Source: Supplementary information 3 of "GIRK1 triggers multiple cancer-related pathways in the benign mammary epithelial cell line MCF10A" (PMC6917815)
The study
The authors make stable lines of benign MCF10A and malignant MCF7 human mammary epithelial cells that overexpress GIRK1, and compare them with wild-type and eGFP-only control lines in tests including migration, wound healing, adhesion and proliferation.

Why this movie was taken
It is one of six motility movies, one per line. The file carries no informative caption or label. From the order in the text it is most likely the MCF10A eGFP control (vector without GIRK1), but this is unsure; it could be another line. Single panel, greyscale transmitted-light view of cells in a culture dish, no fluorescence shown. The coloured marks and lines drawn on some cells are most likely the tracks of individually followed cells; colours probably only tell cells apart. The methods give 3 images per hour over 3 days; no clock or scale bar is visible.

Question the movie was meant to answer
How, and how far, do individual cells of this line move over the recording, when free and when touching neighbours?

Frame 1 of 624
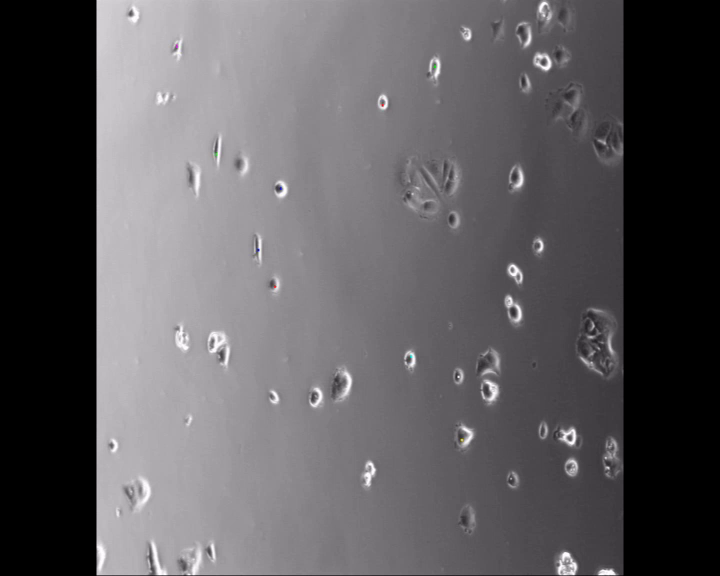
These are human mammary epithelial cells seeded sparsely, so most can move without being blocked by neighbours. The line is probably the MCF10A eGFP control, though that is unconfirmed. In epithelial cells generally, actin polymerisation pushes out a lamellipodium, integrin adhesions grip the substrate, and myosin contraction draws the rear forward. When cells touch, cadherin junctions can hold them together as islands, which restrains individual movement. GIRK1 is a subunit of inward-rectifier potassium channels. Such channels could affect migration through membrane potential, cell volume or calcium entry, or GIRK1 could act by other routes; a control line would give the baseline speed and persistence.

At the start, the cells are at different stages of spreading. Many singles are compact and refract light strongly at their edges, so they stand tall and are weakly spread; one still image cannot tell recent attachment from preparation for division or dying. Others are drawn out into spindles, suggesting polarity, while a few islands have flattened into thin sheets with ruffled margins and closely apposed cells, so adhesion and cell-cell contact are already established there. The tracking marks sit on isolated cells as single points with no path yet, so direction and speed remain unknown.

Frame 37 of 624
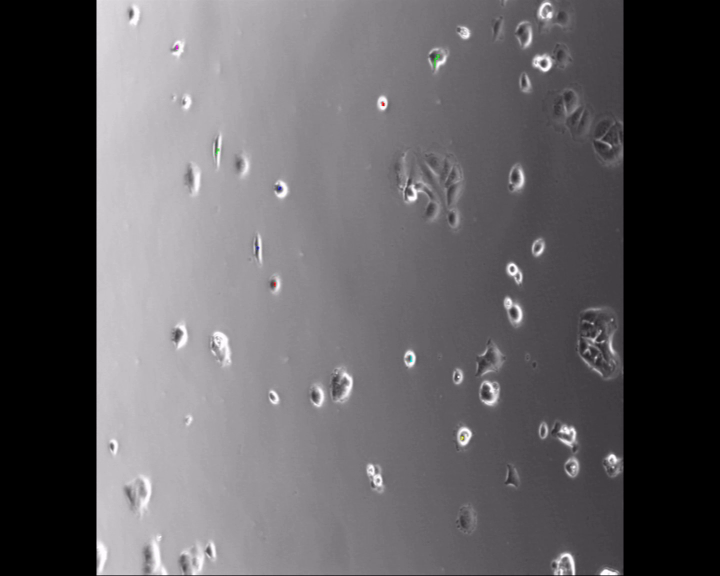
Most of the free cells are remodelling their adhesions and shape in place rather than migrating. Tracks on the isolated spindles and compact cells remain almost points, so polarity or an elongated shape has not yet produced net movement. The clearest exception is a tracked cell left of the upper island group: it stretches, draws in to a compact refractile body that shifts less than its own length, then broadens at one end over a tapering tail, probably with actin-driven protrusion outpacing rear retraction.

Spreading is reversible and not synchronised. One small single flattened into a triangle, whereas a tracked, partly spread cell drew in and became tall and refractile. That rounding could be adhesion loss, raised contractility or mitotic entry; no division is seen there. A free single between the central and right-hand islands goes further: it rounds, shows two side-by-side lobes, then closes into one outline, so it may have divided with its daughters staying pressed together.

The central island stays together while its cells slide and reorient, and it now touches the single below it, which suggests junctions that hold yet can be remodelled. Late in the interval one cell at its margin rounded up, perhaps for mitosis.

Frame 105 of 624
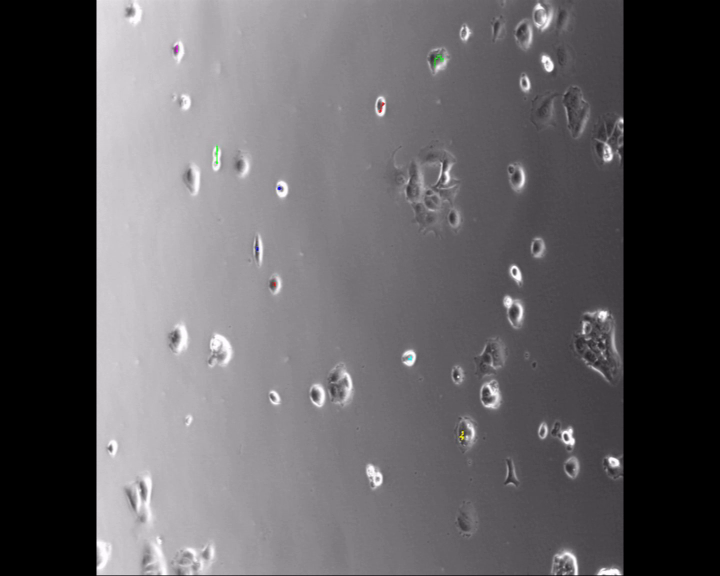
The cells spend this interval rounding, probably dividing, and rearranging their contacts, with little travel. In the central island up to three cells stand tall and refractile at once. Soon after, smaller cells and spiky new lamellipodia appear along its lower side, so mitosis is likely, though no cleavage is resolved there. The same island opens a cell-free gap bounded by arched edges, consistent with actomyosin tension pulling where rounding cells loosened their adhesions.

The neighbouring upper island stretches apart: one sheet-like cell draws away with a concave rear but keeps a narrow bridge to the others, while a rounded companion flattens again against them. Contacts therefore thin under load without being fully lost.

The tracked singles give the best evidence of division. The lower one that stood tall pinches into a dumbbell before spreading widely, so its rounding was probably mitosis rather than adhesion loss or death. The upper spindle first draws up into a sphere, then becomes two refractile lobes along its former axis, so its lengthened track reflects division more than migration. The compact cell up and to the left of the central island also rounds and becomes two-lobed, then closes into one longer outline. Other tracks stay short, showing low persistence.

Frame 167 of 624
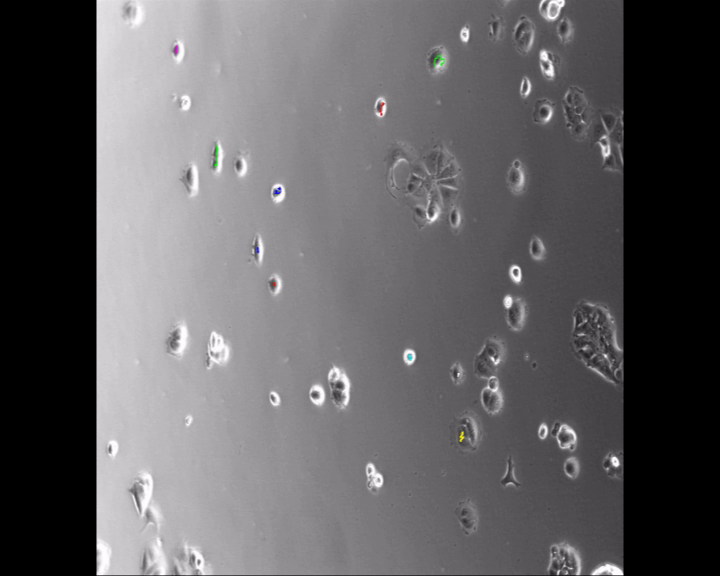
Proliferation and rearrangement inside the islands now outpace travel by single cells. In the central island, neighbours close the earlier gap, and their borders converge on a common point like wedges of a rosette. Lamellipodial spreading and junctional tension could both contribute. On its left side, a cell spreads into a thin crescent while a new rounded hole opens between it and the group, so sealing and tearing coexist. A cell at the lower margin rounds up, then elongates back into the island.

In the upper island, the remaining sheet briefly becomes refractile and then flattens into several smaller outlined cells, making division likely. The partner that had drawn away loses its narrow bridge as it rounds, then only partly respreads, so rounding ended a contact that stretching had left intact. Near the bottom, a flat patch already crossed by a border holds one member that rounds, shows two centres and flattens again, probably as daughters.

The upper tracked spindle's two lobes have respread into one elongated profile: closely joined daughters or one reshaped cell. Most tracked cells stay near their origins; one compact cell shrinks to a small refractile body, then re-expands after shifting by less than its own length.

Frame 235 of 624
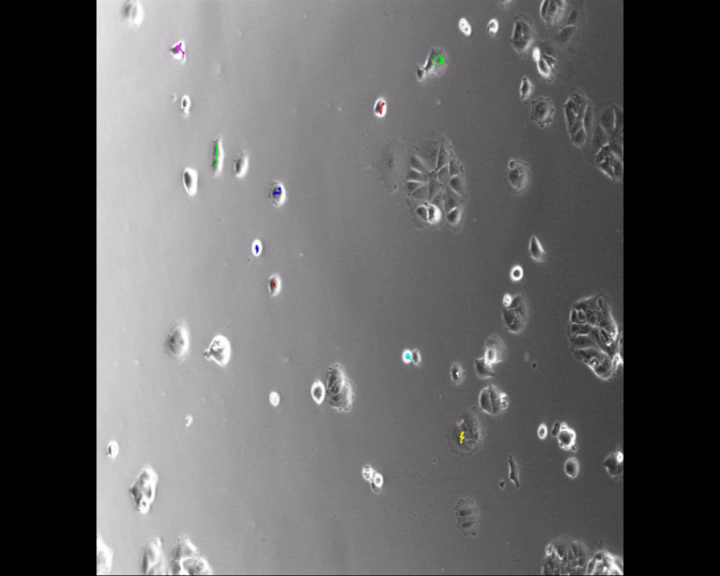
Division is now the commonest event among the tracked singles, and it accounts for what little displacement they show. The compact tracked cell left of the lower clusters, round and refractile at first, pinches into two refractile lobes. The pair rotates, then one partner flattens beside the still-round other. That sequence strongly suggests cytokinesis followed by unequal timing of re-adhesion; the mark stays with the round partner, so the cell hardly travels.

The uppermost left tracked cell rounds, becomes a two-lobed body that stretches out, then respreads as a triangle; its short, branching steps follow that change, so probable division, not crawling, moved its mark. Two untracked neighbours of the upper left spindle also round, show two lobes and respread. The flat tracked cell above the central island draws up into a sphere within its flat footprint, then becomes two joined bodies, so it may be dividing as well. A tracked spindle retracts into a small round cell, while the compact cell above it respreads with a ruffled rim.

In the central island, the hole beside the crescent disappears as that cell spreads into a very thin sheet against the group, probably by lamellipodial advance. The wedge-shaped rosette persists, suggesting stable junctions. A cleft divides the tall body at its lower margin, possibly marking daughters.

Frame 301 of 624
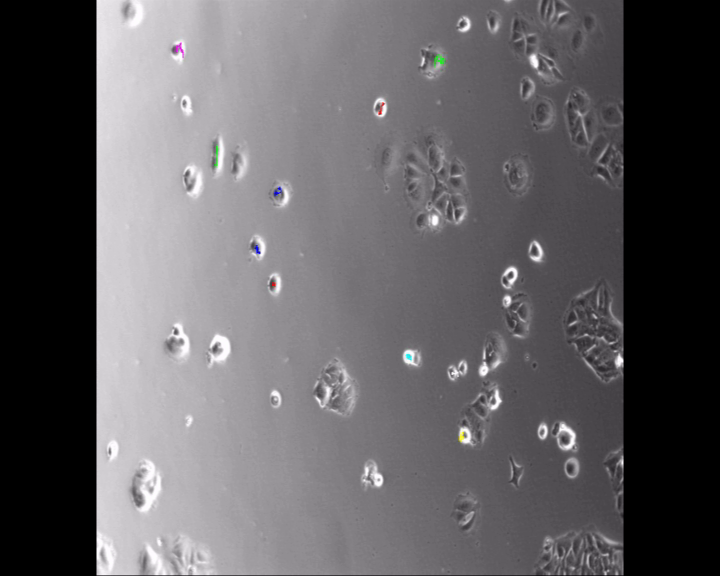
The cells are mostly dividing and exchanging contacts, while the tracked singles still make almost no net journey. The tracked spindle that had retracted to a small sphere becomes a dumbbell in one image, then a single respreading outline, so its retraction was probably mitotic rounding. The round cell above the small right-hand island also pinches into a dumbbell, then its two lobes rotate and overlap without spreading, which strongly suggests cytokinesis. At the central island's lower margin, a cell rounds up and is replaced by two narrow flat profiles, so it probably divided and its daughters re-entered the sheet; another at its upper edge rounds and flattens.

Islands also gain and lose members. The tall single beside the lower island is incorporated into it, whereas the thin crescent cell of the central island pulls away, opening an arched gap and trailing a tail, so its earlier seal was temporary. The rosette becomes lopsided, so its junctions are less stable than I suggested.

Between the two lower clusters, a rounded cell becomes irregular, stretches into a bridge, then shortens. The tracked flat cell's group joins the lower one, with a refractile body now at its mark. A nearby single, which carries a faint mark of its own, rounds, turns ragged and becomes two small bodies; both begin to flatten, favouring division over death.

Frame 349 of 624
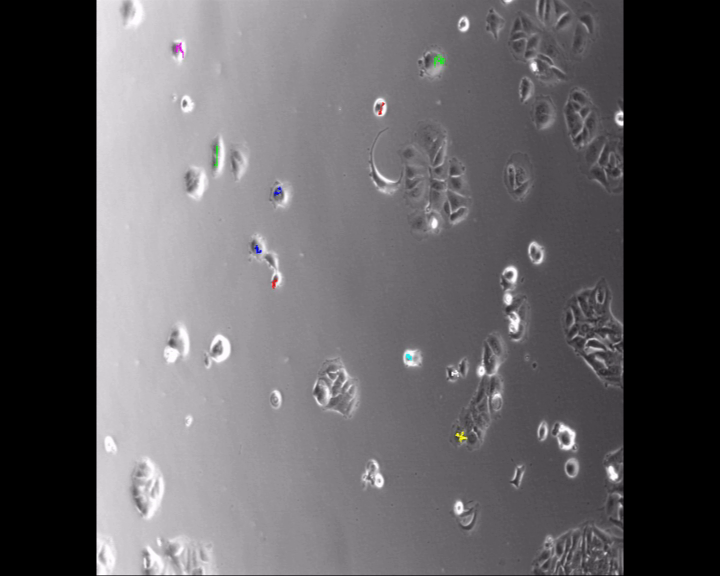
The cells are converting rounding and respreading into new contacts rather than journeys. The tracked cell at the lower island's edge, tall at first, flattens abruptly into the sheet behind ruffled protrusions, so adhesion and actin-driven spreading were restored. Its cross-shaped track shows short moves back and forth. Two refractile bodies then appear beside it and soon flatten, suggesting a division inside the sheet. The same group extends until it meets the island above.

The crescent cell that left the central island stays thin for most of the interval, then quickly becomes a refractile crescent with a long, fine arc. Retraction of its sheet against persistent edge adhesions probably explains this better than fast migration, as the cell stays nearby. The island it left reorganises its rosette into rows along a straight border.

Late on, the lower left tracked single stays a compact sphere for several images, then within two images becomes two bodies joined by a thin neck, one spreading up to the tracked cell above. This looks like cytokinesis, with one daughter making a new contact. The free single between the central and right-hand islands again rounds and pinches into two lobes, as it did near the start, so it may be in a second cycle. The supposed daughters above the small right-hand island now look like one tall body, weakening that division reading.

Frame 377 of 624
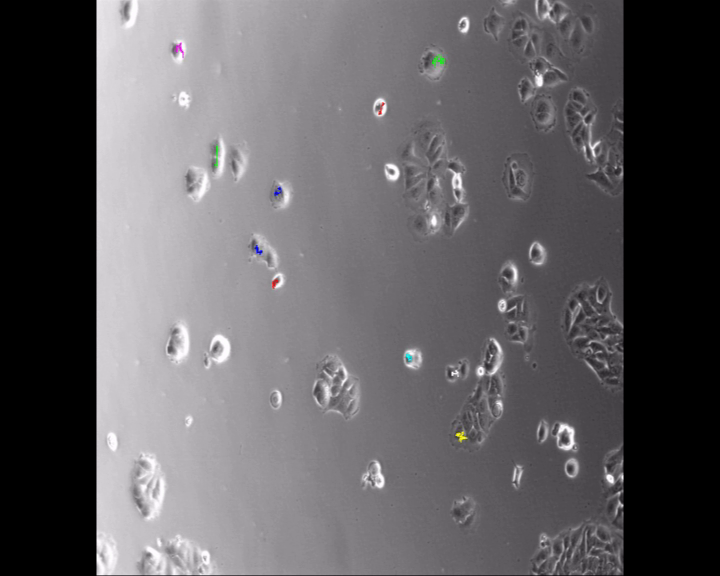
The cells are letting go of the dish and re-adhering within the same small territories, and the tracks barely lengthen. The crescent cell beside the central island first keeps its long arc, then the arc shortens and beads, and the cell ends as a compact refractile body nearby. This supports retraction as the last edge adhesions fail; mitotic rounding or death remains possible.

On the opposite flank of that island, a cell turns tall and lumpy, then flattens into narrow profiles, perhaps after division. A tall, stretched cell later stands there as the gap beside it widens, probably under contractile tension. At the upper right, a cell between two islands rounds into separate refractile bodies, then a thin strand joins the groups.

Re-spreading is equally active: the small right-hand island's tall cells flatten into outlined neighbours, and the lowest round-and-crescent pair becomes one spiky, spread profile. The probable daughter between the tracked cells now flattens against the upper one, while its partner below stays compact. The neck between them thins to a faint link, as expected when daughters part.

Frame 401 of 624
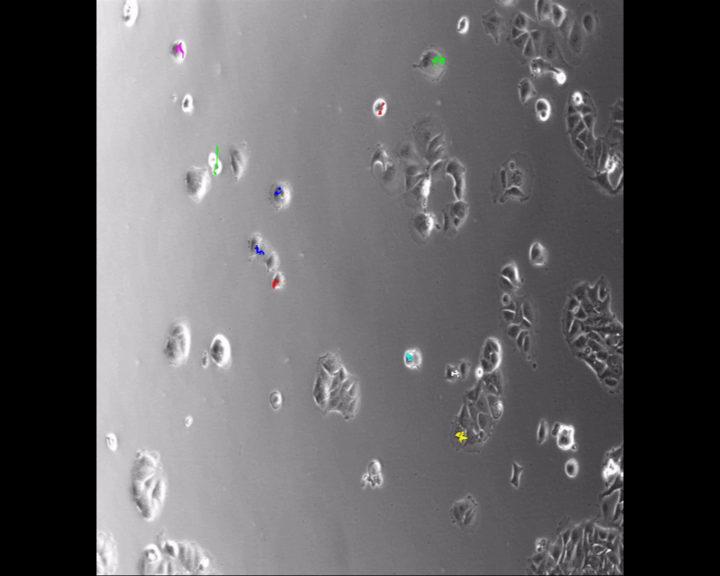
The cells again recycle their adhesions, and rounding proves reversible for the former crescent cell beside the central island. It becomes a compact sphere, flattens, then reappears as a hooked profile next to a flatter one beside the island. That argues against death and favours mitotic rounding, although no cleavage is resolved and one respreading cell is possible.

On the island's opposite flank, the stretched cell snaps into two short, tall bodies, then elongates again as a curved strap. Renewed adhesion and spreading probably restore this bridge, but the gap it frames still widens as a cell on the island side rounds up, consistent with contractile tension.

Above, a broad, flat cell stays spread until late, then rounds abruptly, possibly entering mitosis. The upper left tracked spindle shortens into a refractile, constricted body, so division or retraction could explain it. The flat tracked cell above the central island extends one pointed protrusion without net travel.

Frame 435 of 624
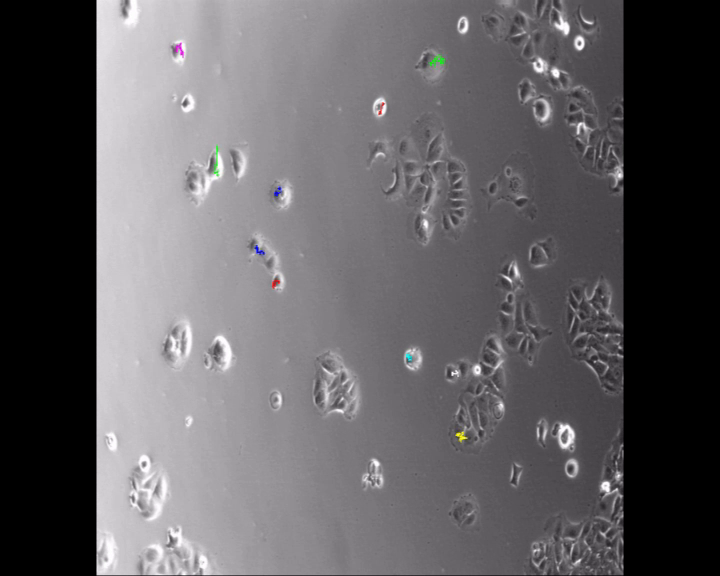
The cells are restoring adhesion and re-forming small groups, still with barely lengthened tracks. On the central island's right flank, the curved strap quickly becomes a ladder of wedge-shaped cells with clear cross-borders, and the row then stays stable. I was probably wrong to treat that strap as one stretched cell; tight contact may have hidden several. The tall cell across the gap elongates and then flattens, fitting adhesion taking over from rounding, though the gap remains.

The former crescent's two profiles separate: one stays a pointed hook, while the other spreads fast into a thin arc against the island. This strengthens the daughter-cell reading.

At the upper right, a round cell briefly becomes a figure-eight, then its lobes overlap and it looks like a single body. Stacked daughters or failed cytokinesis are both possible. Below, a compact single flattens into angular, bordered compartments, probably daughters. In the small group beside the central island, one cell stretches outward, linked by a thin sheet. The upper left tracked body respreads against its neighbour.

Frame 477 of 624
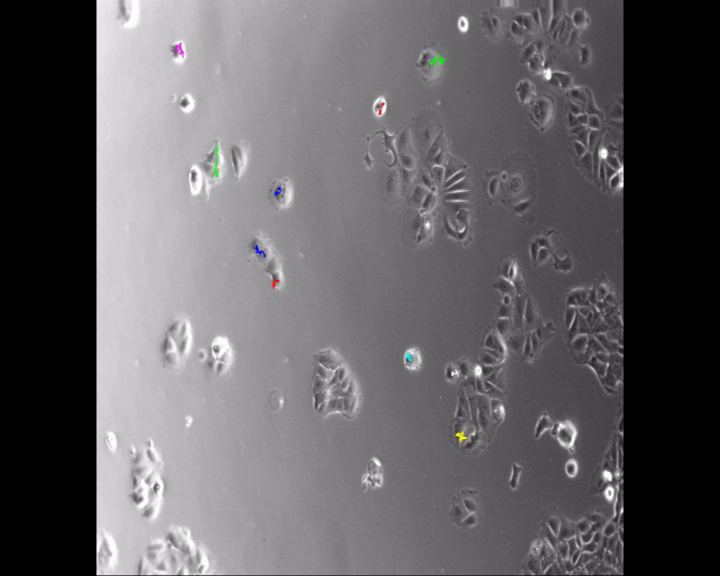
The cells keep spreading and pulling on one another within their own territories, so their contacts change while the tracks barely lengthen. In the small group below the broad, thin cell, one member first bulges upward, then swings around and away. It stays linked by an arched strand that thins steadily as its body settles nearby with a ruffled edge. This is probably crawling against a tether of residual adhesions or an unretracted tail; a membrane bridge between daughters is also possible.

On the central island's right flank, the ladder fans out as its outer margin spreads, while its inner ends meet the island. The upper gap thus largely closes, probably by lamellipodial advance and new junctions. Its lower cells curl around one another.

Of the two former crescent profiles, one apparently flattens into the island; the other becomes an arch with a thin link to an outlying body.

Beside the upper left tracked spindle, a small spread group with more than one dark centre turns ragged; most of it then draws up into one tall, refractile body beside a flat remnant, perhaps as a member enters mitosis. The lower tracked cell flattens against its probable sister, broadening a contact that had been only a faint link.

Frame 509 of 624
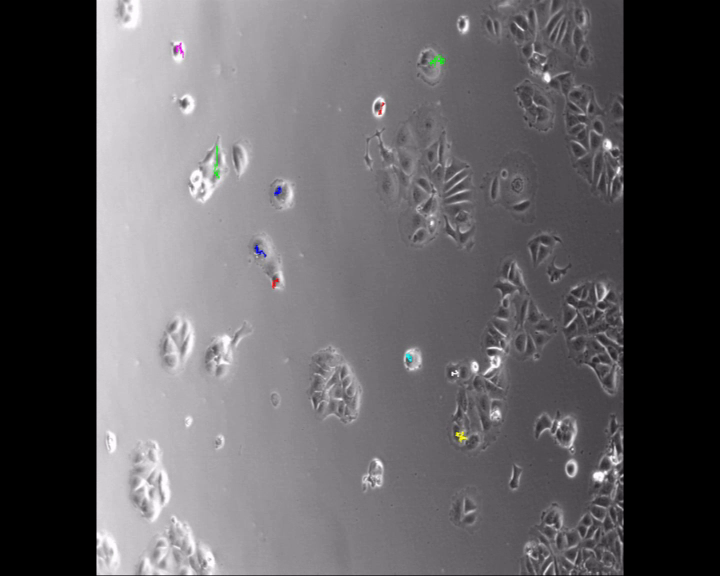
The cells now mostly respread after rounding, and their tracks still hardly lengthen. One body breaks that pattern: a small satellite of the group left of the compact island comes loose and moves away across bare dish, covering about five compact-cell lengths by the end of the interval. It stays small and unspread, so a loosely attached cell crawling and a detached fragment drifting are both possible.

In the group it left, a tall member flattens first. A cell there then extends a long, broad-tipped process into open space, probably led by actin protrusion, while the group stays anchored. Beside the upper left tracked spindle, the tall body becomes lobed with two dark centres, then three or more, so it is a rounded clump of cells, some perhaps dividing, rather than one clear mitosis.

The tethered cell below the broad, thin cell loses its strand and ends as a separate spiky body. This fits a failing adhesion or tail, though a severed daughter bridge remains possible.

At the upper right, the two tall bodies flatten into one sheet with several outlined cells, making daughters likelier than failed cytokinesis. Near the lower right, another tall body becomes bordered compartments. Late on, a cell where the lower island meets the upper one abruptly turns refractile, through contraction or possible mitotic entry.

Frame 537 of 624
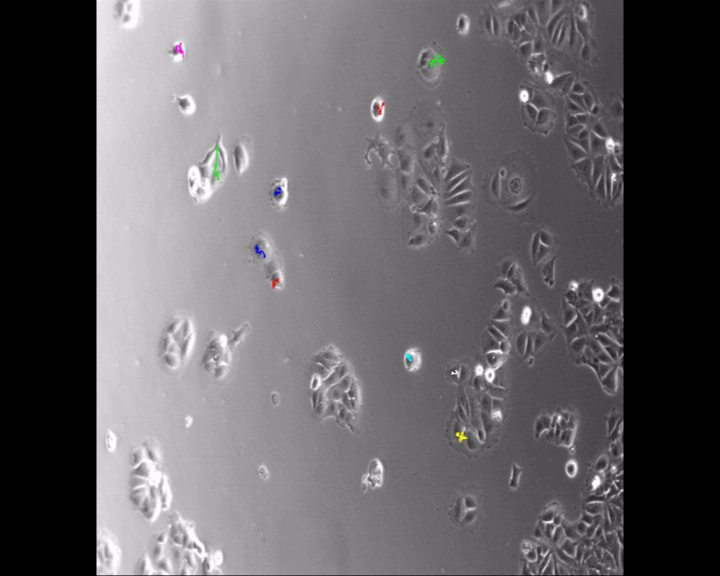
Cells embedded in the islands are now rounding up in several places at once, so dense contact has not stopped them cycling, if these are mitoses. In the upper of the two joined islands, a flat cell narrows, becomes a refractile sphere, then lengthens while its neighbours stay flat. That order fits mitotic entry and perhaps anaphase, though no furrow is resolved. Late on, single cells also round up in the right-hand island, the compact upper-right island and the compact island to the left. At the islands' junction, the cell that turned refractile first stretches, then ends as a ball, which fits mitotic rounding better than a brief contraction. The compact tracked cell above the central island also rounds, turns lumpy and lengthens again, perhaps a second division-like cycle.

Contacts re-form too. The spiky cell that lost its tether lengthens and again lies against its former group, so that separation was reversible. Beside the central island, the outlying body and its link are drawn into one star-shaped profile, suggesting the body was a cell process, or a neighbour that rejoined.

At the lower right, a tall group flattens into a row of bordered cells. The upper of the paired tracked singles contracts in place; tracks barely grow. The small free body keeps moving away, by roughly three more compact-cell lengths.

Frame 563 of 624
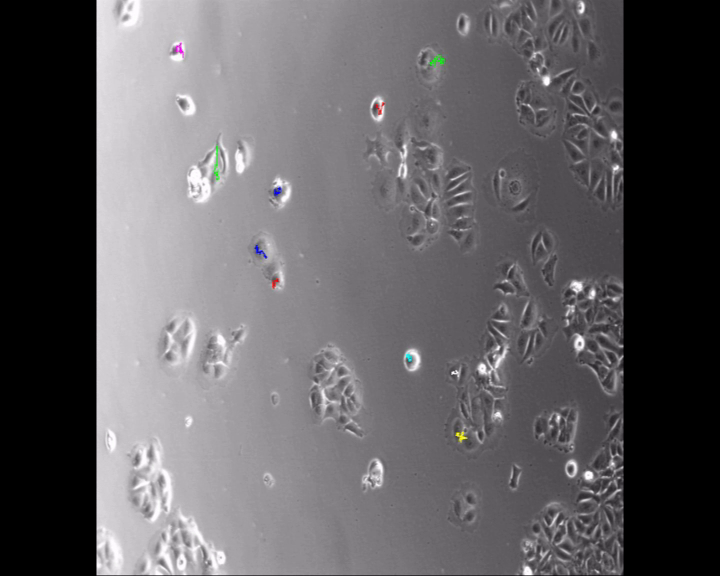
Several of the cells that had rounded inside the islands now re-attach, so most of those roundings were short-lived, which fits mitosis better than death. At the top of the central island, one flat cell narrows to a spindle, becomes a sphere, then turns lobed and spreads into a broad, ruffled profile. Soon after, its neighbour to the left narrows and brightens, then appears as two refractile bodies end to end. This is probably cytokinesis, although one cell constricted as it stretches remains possible.

In the upper of the two joined islands, the lengthened refractile body quickly flattens into narrow, bordered cells, which strengthens the division reading. Bright bodies in the compact upper-right, left and right-hand islands also flatten, while a fresh sphere forms at the right-hand island's margin.

The broad-tipped process of the small left-hand group thins behind its tip, so that protrusion has not carried its cell away. The small free body that left this group almost stops, so its travel comes in bouts. The upper paired tracked single regains a ragged rim, but tracks barely change.

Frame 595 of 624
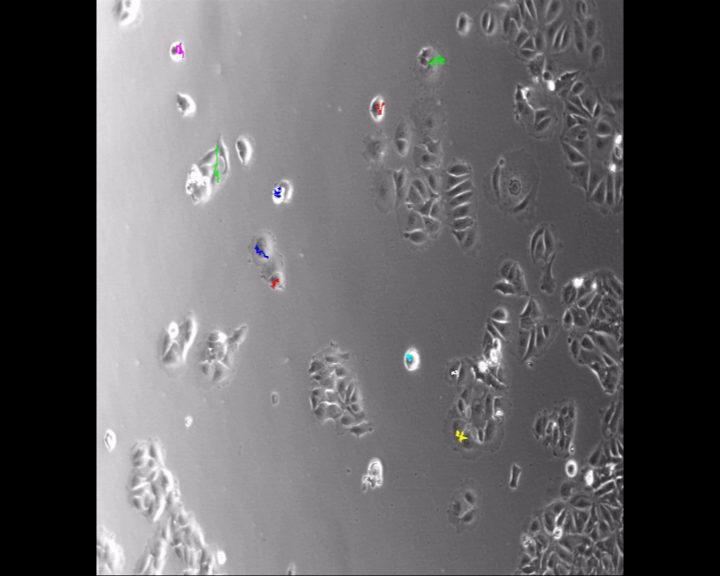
The cells that had rounded within the islands quickly regain adhesion, and this strengthens the division reading. At the top of the central island, the two end-to-end refractile bodies are joined by a thin strand early in the interval, then flatten into separate profiles with a pale space between them, as daughters parting from a residual bridge would. At the right-hand island's margin, the sphere flattens, then a ragged body beside it turns tall and flattens too, so rounding recurs there. The compact lower island has a similar brief rounding.

The star-shaped neighbour of the central island becomes a broad disc, probably as lamellipodia fill in between its points, while the once-tethered cell lengthens into a narrow neck with a flared end. In the upper-right compact island, late contraction at one edge accompanies a widening gap.

The upper paired tracked single ends as a tall body beside a crescent, perhaps dividing. Tracks barely grow. The farthest traveller, the small free body, starts again after its pause, covers about four compact-cell lengths quickly, then slows and reaches the edge of the field. It goes on without visible spreading, and its stop-and-go movement leaves crawling by a poorly attached cell and drift of a loose cell or fragment both open.

